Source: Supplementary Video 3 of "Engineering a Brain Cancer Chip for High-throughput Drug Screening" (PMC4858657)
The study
The authors make a microfluidic chip from photo-polymerised PEGDA hydrogel, with channels and microwells in which human glioblastoma cells (U87 line) can be cultured and exposed to drugs.

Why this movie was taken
It is part of the design work on the chip. Six designs of microwells and microchannels were fabricated to test cell capture. A suspension of U87 cells (2 × 10⁶ cells/ml, 200 µl) was injected into the center inlet of each design and recorded by time-lapse on an Olympus fluorescence microscope. No drug is used, and no fluorescent marker is mentioned; the views are greyscale. Layout: six panels labelled A to F under the heading "Cell capture". The small still picture at the left of each panel shows the channel and microwell layout of that design; the larger image that appears beside it is the microscope view of a microwell and its opening or connection to the channel. Frame interval, total duration, scale and the dimensions of each design are not stated.

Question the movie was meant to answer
How do cells move through the channels and microwells of each design, and does cell capture differ between designs?

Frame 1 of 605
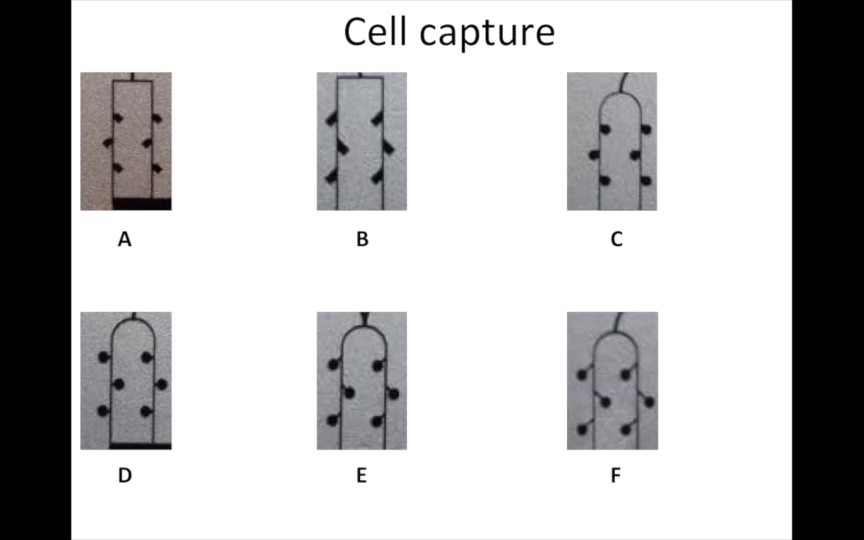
The system is a suspension of U87 glioblastoma cells about to be carried through a hydrogel channel network and, in part, caught in side wells. U87 cells normally spread on a substrate, but in suspension they round up, and over the seconds to minutes of loading they should behave almost as passive, slightly dense particles. Flow at this scale is typically laminar, so a cell tends to stay on its streamline and leaves the channel only where fluid turns into a well or where it settles out in slow fluid. PEGDA generally resists protein adsorption and cell attachment, so early capture probably depends on shelter from flow rather than integrin adhesion. Retained cells could later contact one another and form aggregates.

The experiment varies that shelter. In each layout one inlet channel splits into two parallel branches lined with staggered wells: angled, straight-sided pockets in A and B, round wells opening directly onto the channel in C, round wells on a short straight neck in D, and round wells on oblique necks in E and F, longest in F. A longer neck may protect cells from washout but admit fewer. In a later chip of this kind, dead-end wells fed only from the channel lost most cells to the outlet (PMC8983150).

About 4 × 10⁵ cells are injected per design, but none is visible yet; only the layout stills are present, so capture cannot be judged.

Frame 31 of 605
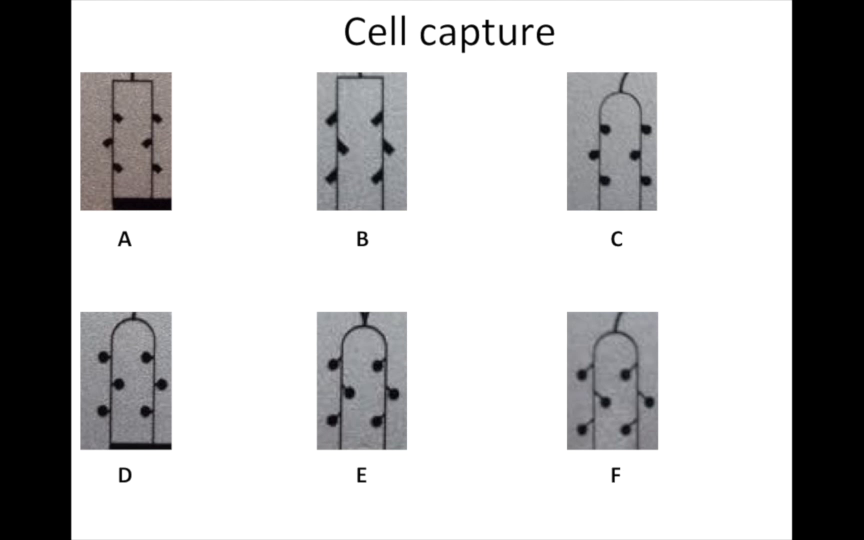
The U87 suspension is still out of view: through frame 31 only the layout stills of the six designs are shown and they do not change, so no cell has yet been seen to flow, enter a well or be retained. This says nothing about whether loading has begun, and it should not be read as cells failing to arrive, because a single cell could not be resolved in pictures that cover a whole branch pair. The dark lines and pockets in these stills mark the channels and wells themselves, not packed cells. Evidence on capture has to wait for the microscope views of individual wells.

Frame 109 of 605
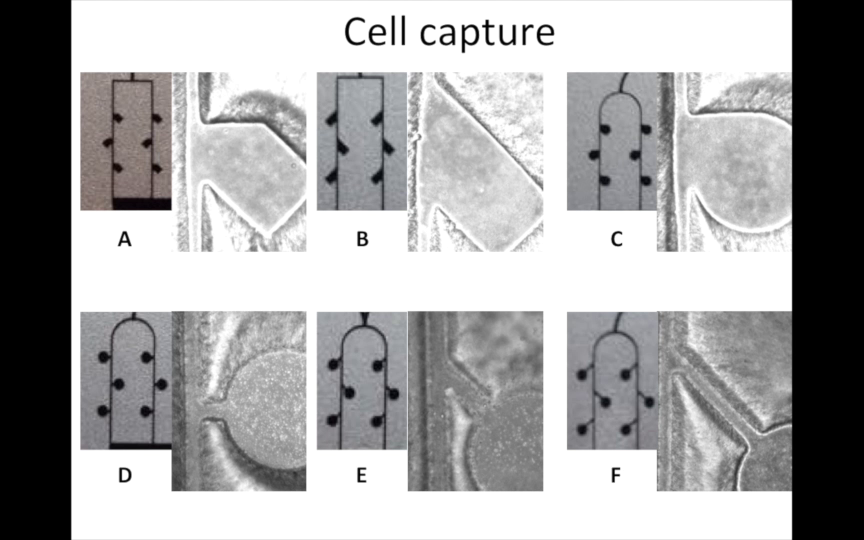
No well can yet be said to hold U87 cells, although small bright specks are scattered across wells D and E, more densely in D. Rounded, refractile cells could look like this, but so could debris or texture on the base of the well. The specks lie singly and evenly right up to the well walls, without the gradient from the mouth that fresh inflow should leave, and a single view cannot distinguish settled cells from drifting ones or from fixed features. Wells A, B and C show no clearly resolved cells, and F shows only faint specks in the visible part of its well. Contrast and focus differ between panels, so this is not a difference in capture.

The openings should set how fluid enters. A, B and C open broadly onto the channel, where flow could sweep in and out. D narrows to a short neck, E has a short oblique neck and F a long one, where exchange should be weaker.

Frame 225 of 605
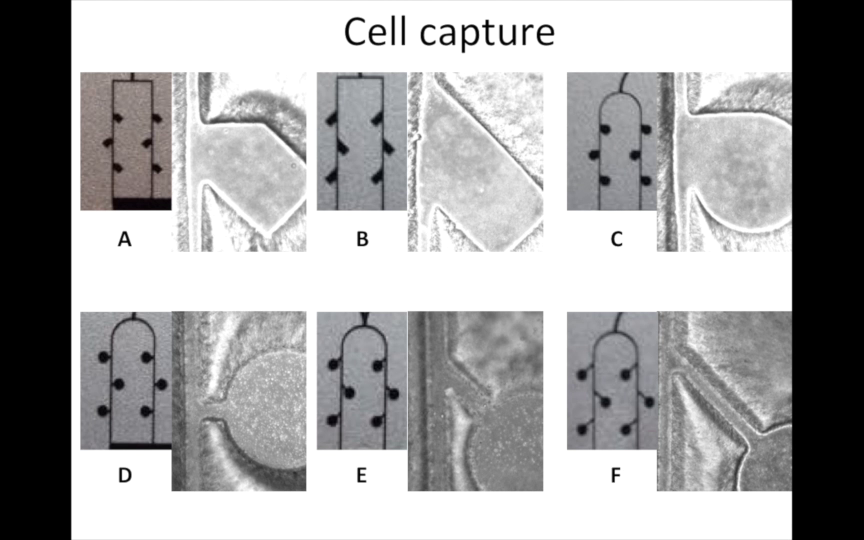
No U87 cell visibly enters, leaves or moves within any of the six wells over this interval, and the channels beside them show no passing cells. The specks in D and E keep exactly the same pattern, and so does everything else in all six views, down to the fine texture of the gel. Live views of a fluid-filled chip would be expected to vary at least slightly, so these are most likely single images held on display before the recordings play.

The stillness is therefore not biological evidence. It cannot show that the specks are resting cells, because nothing here tests whether they move, and it cannot be taken as retention, since without visible flow the necks and mouths are not being challenged. Cells that move while the walls stay fixed would be the first useful evidence.

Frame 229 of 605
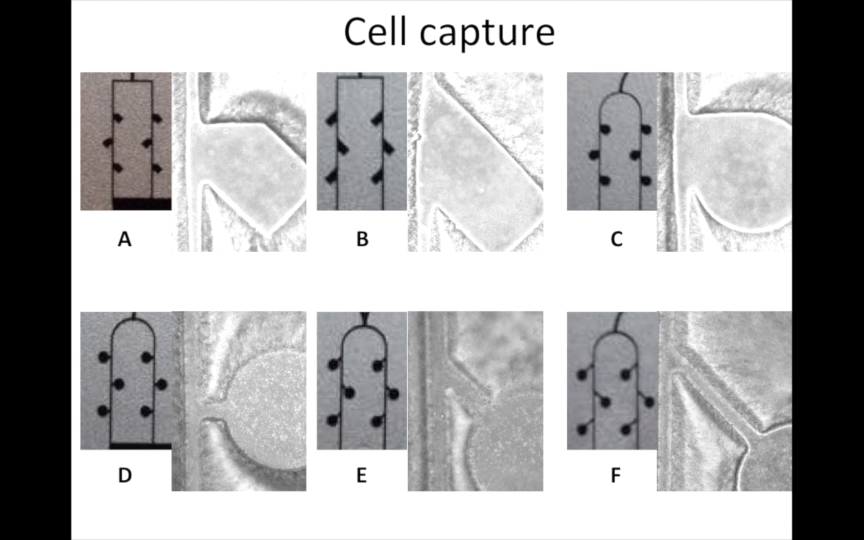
No U87 cell can be seen entering, leaving or shifting within any well over these few frames, so the system shows no capture or washout yet. The one change is shared: all six views become paler and lower in contrast in the same step. Because the solid hydrogel changes along with the channels and wells, and in every design at once, this is a change in how the images are displayed, not cells arriving or changing shape.

It probably marks the moment when the held images give way to the recordings. The specks in D's and E's wells, and the pair beside E's channel wall below its neck, keep the same places through the change. That fits fixed texture or resting objects, but the interval is too short to exclude slow drift. Movement within a well while its walls hold still would separate these.

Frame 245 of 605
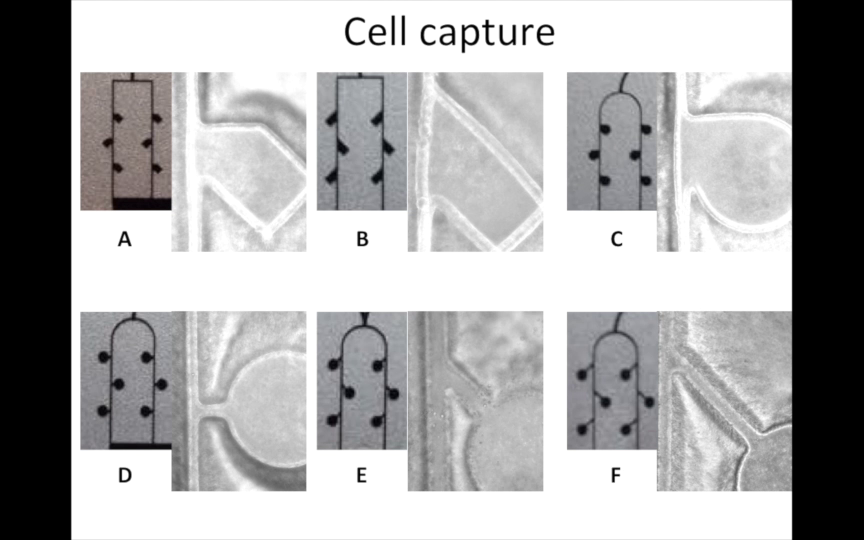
No U87 cell is seen entering, leaving or being held by a well in this interval; what changes is mostly the depth at which the wells are viewed. D switches first, then A, then B and C: their walls broaden or double and the surrounding hydrogel blurs too, as refocusing would cause and arriving cells would not.

D's specks disappear with this shift. They therefore lay in one plane, either as surface texture or as objects resting on the floor, and their loss is not washout. E is less simple: its well becomes paler and loses its specks while the neck and surrounding hydrogel stay similarly sharp. A and B also lose faint mottling from their wells in a step before they refocus, with their walls unchanged. Fresh fluid over the floor could do this, but the cause is not shown.

In B, small rounded bodies appear along the channel, one near the lower lip of the well mouth. They are more likely bubbles or wall defects than cells, since an irregularity was already present on that channel wall in the first views. F is unchanged.

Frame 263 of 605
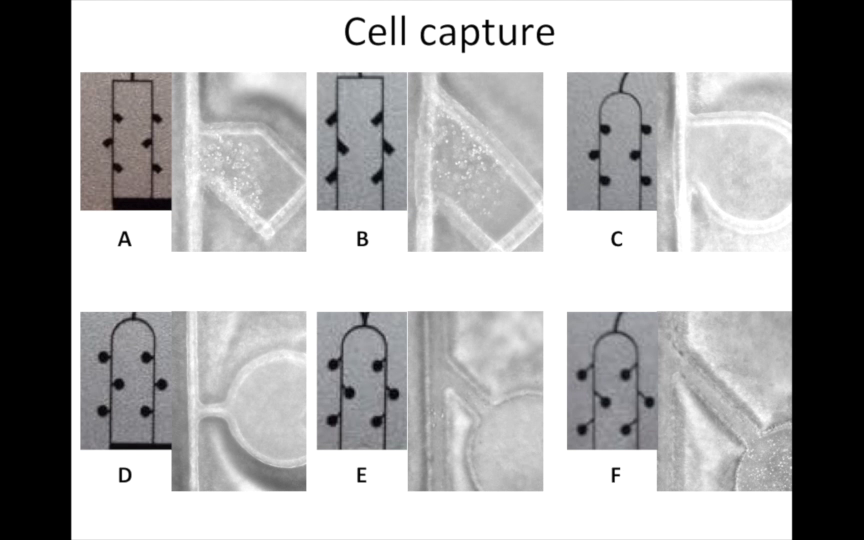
U87 cells now appear inside wells A and B, the first convincing sign of loading. Dozens of discrete, round, refractile bodies come into view, in B first and then A, as expected of rounded suspended cells. They occupy the half of each well nearest the channel, and in A the first lie along the lower oblique wall, while the far ends stay nearly empty. That gradient suggests cells carried in through the broad mouths and dropped where the flow weakens, probably without adhesion.

The cells appear in steps. A's walls change focus as its first cells appear, but its second, larger group arrives while the walls hold still, roughly tripling the resolved bodies, so this gain is real rather than a focus effect. B's bodies also become more numerous and change position from one view to the next. No path into a well can be followed.

F's well also shows bright fine specks as its walls refocus. They lie where its faint specks already were, so they are floor features brought into focus rather than cells admitted by the long neck. C, D and E show no clear cells in their wells. Loading may be timed differently between designs, so this does not yet rank capture.

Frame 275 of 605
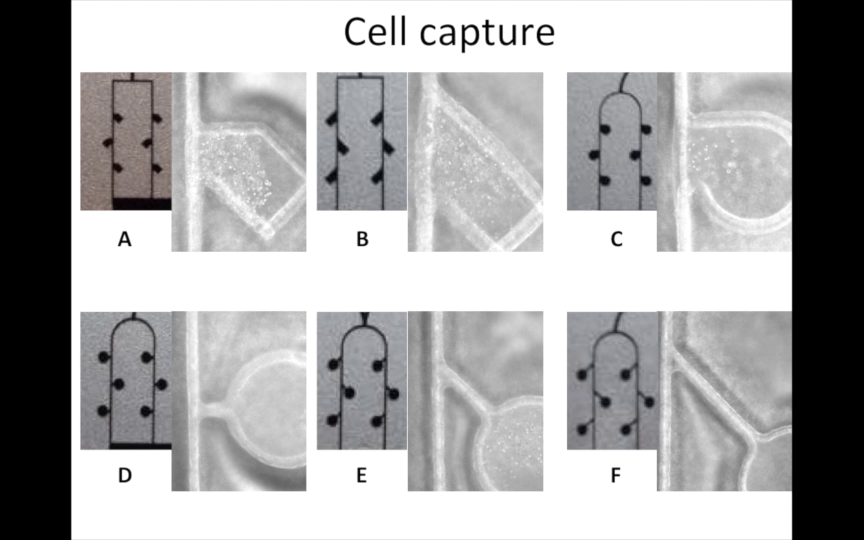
U87 cells now reach well C, and those already in A and B lie in new positions, so cells inside the wells are still being carried by fluid rather than fixed to the floor. A's walls stay as they were while nearly every body inside moves, which focus alone would not do. In C, rounded bodies appear in one step, mostly in the half nearest the mouth, while its walls change only modestly. In A, bright cells now form a denser group deeper in the well, short of the empty far corner. In B, the cluster near the mouth has thinned and cells are spread toward the far end. Inflow or slow recirculation through the broad mouths would explain this, though the jumps between images hide the paths and cells could also have been exchanged with the channel.

E's well gains many bright specks where it was smooth a moment before, possibly cells admitted by its short neck, but its focus shifts at the same moment. F's specks vanish as its walls refocus, as floor features would. D still shows no clear cells.

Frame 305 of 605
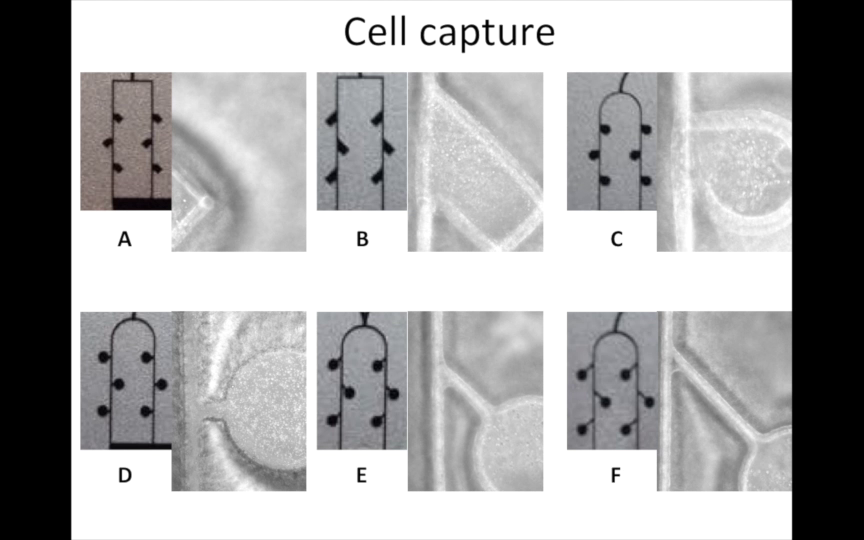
U87 cells fill well C from its mouth inward. The few cells near the mouth are joined by many more reaching the middle of the well, then in the next step most bodies lie in the far half and the mouth side thins, with the resolved bodies in the middle of the well rising from roughly 14 to 30 to 53. This fits a loaded front carried deep through the broad mouth before cells settle. A rounded outline at C's far edge was faintly present before loading and is probably a stuck bubble or wall feature.

E and F now give the first good evidence of cells behind narrow necks. While their necks and gel hold still, the bodies in E's well take entirely new positions from view to view. A few distinct round bodies appear in the visible part of F's well, about double, then thin again. Fixed texture would keep its pattern, so these are probably suspended cells moving in fluid.

In A, cells spread toward the upper wall and far side; the final view then jumps to the far corner, so A's cells have left the field, not the well. B's cells blur out and return as finer specks, a focus effect. D's specks return in exactly the places they held before loading, so they are floor features, not cells.

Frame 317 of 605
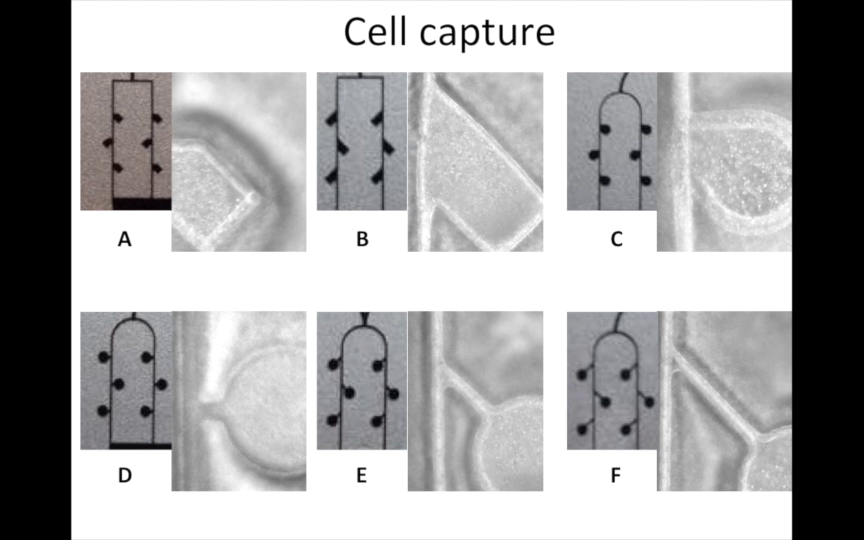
Well C gains more U87 cells and its cells are rearranged, so they are not yet fixed in place. Early in the interval its pattern changes in one step, leaving more numerous and more distinct rounded bodies across the centre and toward the lower wall; it then stays the same. The rounded outline at the far edge is no longer distinct in that step. Cells lying over it or a change of focus could hide it, so this does not show that it moved.

A's view moves back to show more of the well, whose far part now has a dense, fine grain up to the walls. A's floor was smooth when it was seen in sharp focus before loading, so this grain is probably cells. B's grain sharpens together with its walls, and D's specks vanish as its walls blur, so neither shows gain or washout.

In E and F the bodies again take new positions while necks and gel stay fixed, and F's visible part, nearly clear of distinct bodies for one view, shows about ten in the next. Cells are therefore probably still passing into or circulating within both wells, though none can be followed through a neck.

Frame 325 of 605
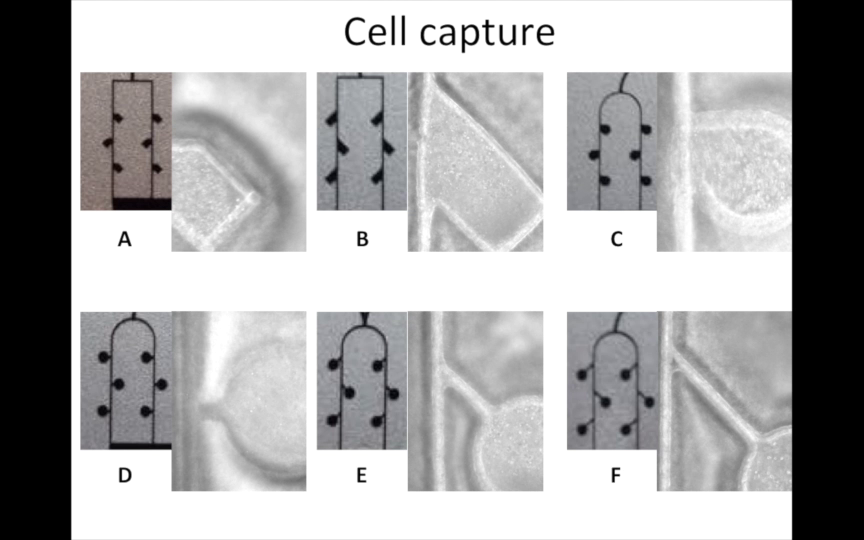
Well C still contains many U87 cells, and they now look more crowded. In one abrupt step, the separate round bodies across its centre give way to a dense, mottled grain, brightest toward the lower wall and far side, with the part nearest the mouth finer and less distinct. The pattern then barely changes. Cells arriving or settling onto those already there could produce this, since unattached cells in sheltered fluid would pile up where flow is weakest. However, C's view also brightens and its channel wall softens at the same step, so a focus change could merge neighbouring cells into one texture. This is not evidence of cell-cell adhesion or aggregation.

In E and F the bodies inside the wells change position again while the necks and gel hold still, as expected of unattached cells moving in the fluid, but none can be followed through a neck. A and B show the same image throughout, so their unchanged grain says nothing about settling or washout. D's walls blur further and a few faint points appear, too poorly focused to identify.

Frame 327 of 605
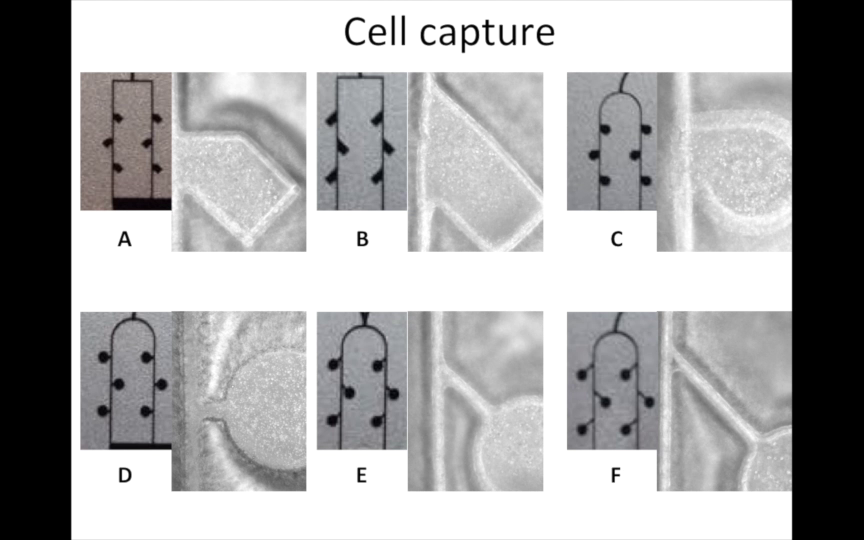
Well A now holds U87 cells along its whole length, including the far corner that was nearly empty when cells first appeared. As the view steps back to include the mouth, the dense grain resolves into separate bright, round bodies, with some of the clearest near the far wall. A's floor was smooth before loading, so these are cells rather than floor texture, and fluid entering the broad mouth probably carried them deep. The view changes in one jump, so their arrival is not seen.

In B, too, the bodies occupy new positions throughout the well while its walls hold, so its cells are still moving rather than settled. In C, the mottled grain returns to discrete round bodies across the well. So quick a reversal weakens my earlier suggestion that cells had piled up; focus probably merged them.

D's well again shows dense bright specks as its walls and neck sharpen. They fall in exactly the places they held before any well was loaded, so they mark the floor and not captured cells. E and F show no new image here.

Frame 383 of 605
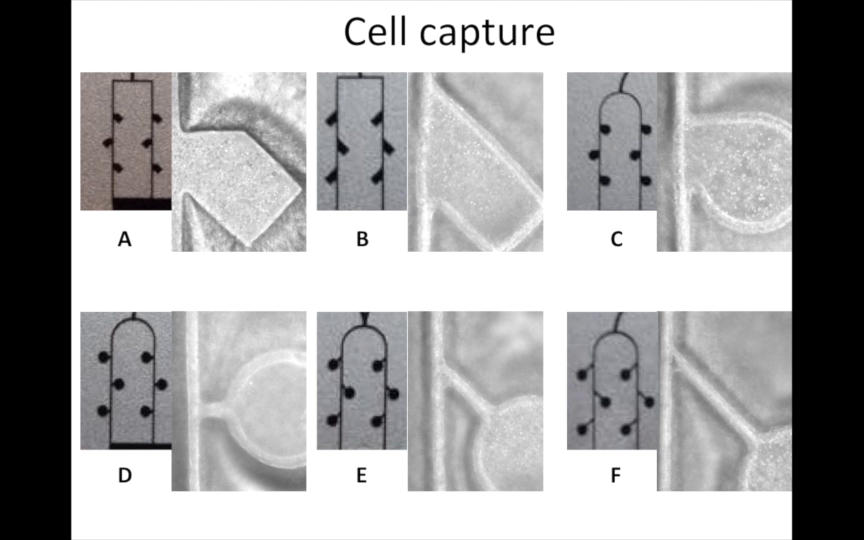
Well A's U87 cells are probably beginning to come to rest. Its walls and surrounding gel sharpen in steps almost to the focus of the first views, when its floor was smooth, yet the well now carries dense, fine bodies up to every wall, so the grain is cells and not base texture. Toward the end of the interval their pattern changes much less between views.

D admits its first cells. Its floor specks disappear as focus leaves that plane for a sharp view of walls and neck, in which the well is nearly empty. Later, with walls and neck fixed, faint bodies appear where the neck opens into the well; a close group advances into it, and one bright body moves along the upper wall. This is entry through a narrow neck, followed over several views.

C keeps its load but nearly all its bodies change position between views late in the interval, while its walls hold, so those cells are still drifting. B's bodies change once more and then the view stops changing; E's pattern also renews itself before its view stops. F's visible part fills with closely spaced bodies whose pattern keeps renewing while its neck holds still, so cells behind these necks are still unattached.

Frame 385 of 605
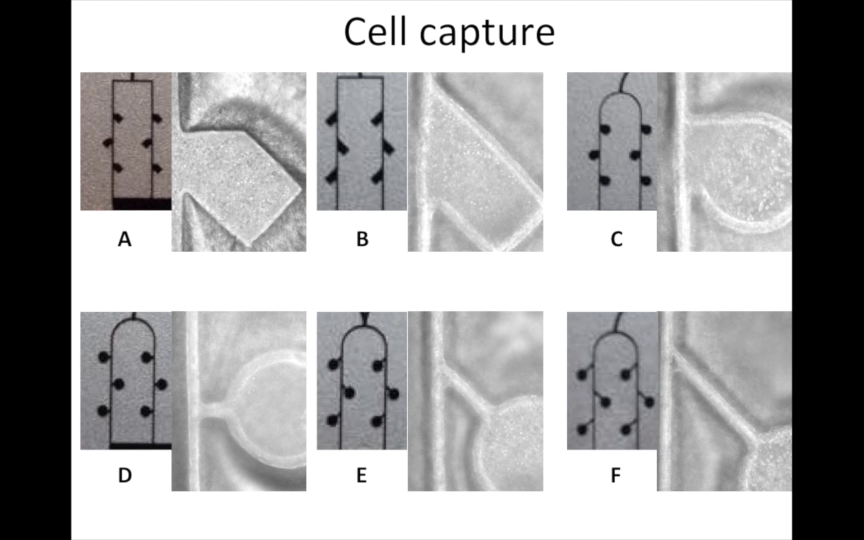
Well C's U87 cells show the largest change. The bright, separate bodies in its centre and far half give way in one step to softer, partly joined patches, while the well's walls keep nearly the same sharpness. Unattached cells shifting in residual fluid motion could do this, but so could a small change of focus at the cell layer. The patches should not be read as cells spreading or adhering, which takes far longer and is unlikely on PEGDA.

In D, the bright body by the upper wall has moved a little farther along that wall, away from the neck, while the walls and neck stay fixed. Displacement along the wall supports a cell carried by fluid that entered through the neck, rather than debris fixed to the gel.

Well A's pattern alters only slightly and its walls and overall density hold, as expected of cells close to rest. Wells B, E and F do not visibly change.

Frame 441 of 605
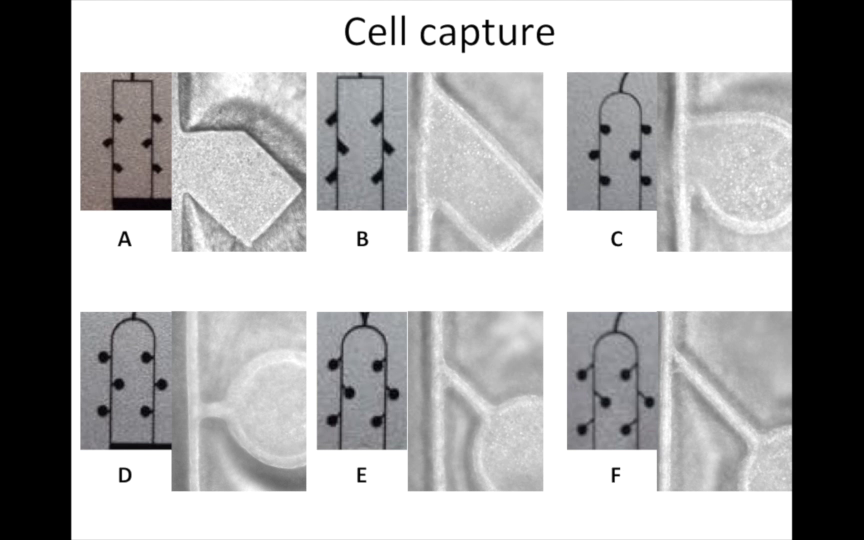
Well D now takes in its main load of U87 cells through the narrow neck. A few bodies that had entered drift across the well; then, while walls and neck stay fixed, a dense granular stream spreads from the neck and many bright, round bodies reach the far side. Over the next views the brightest group shifts from the upper far side to the middle and then the lower far side. This fits a jet entering the well, turning at its far wall and circulating, although part of the well lies outside the view. By the end the bright group has dispersed into a general grain, so the neck slowed entry but did not prevent it.

C's patches give way to discrete bodies whose positions change with every new view, although its walls change little. This rules against spreading or adhesion and shows unattached cells still moving until its view stops changing. A differs: successive views become almost identical, as expected if its cells have come to rest.

F's bodies renew their pattern a few more times and end softer and less bright, with the neck unchanged; this may be settling or redistribution and is not washout. F's view then stops changing, while B and E show the same image throughout.

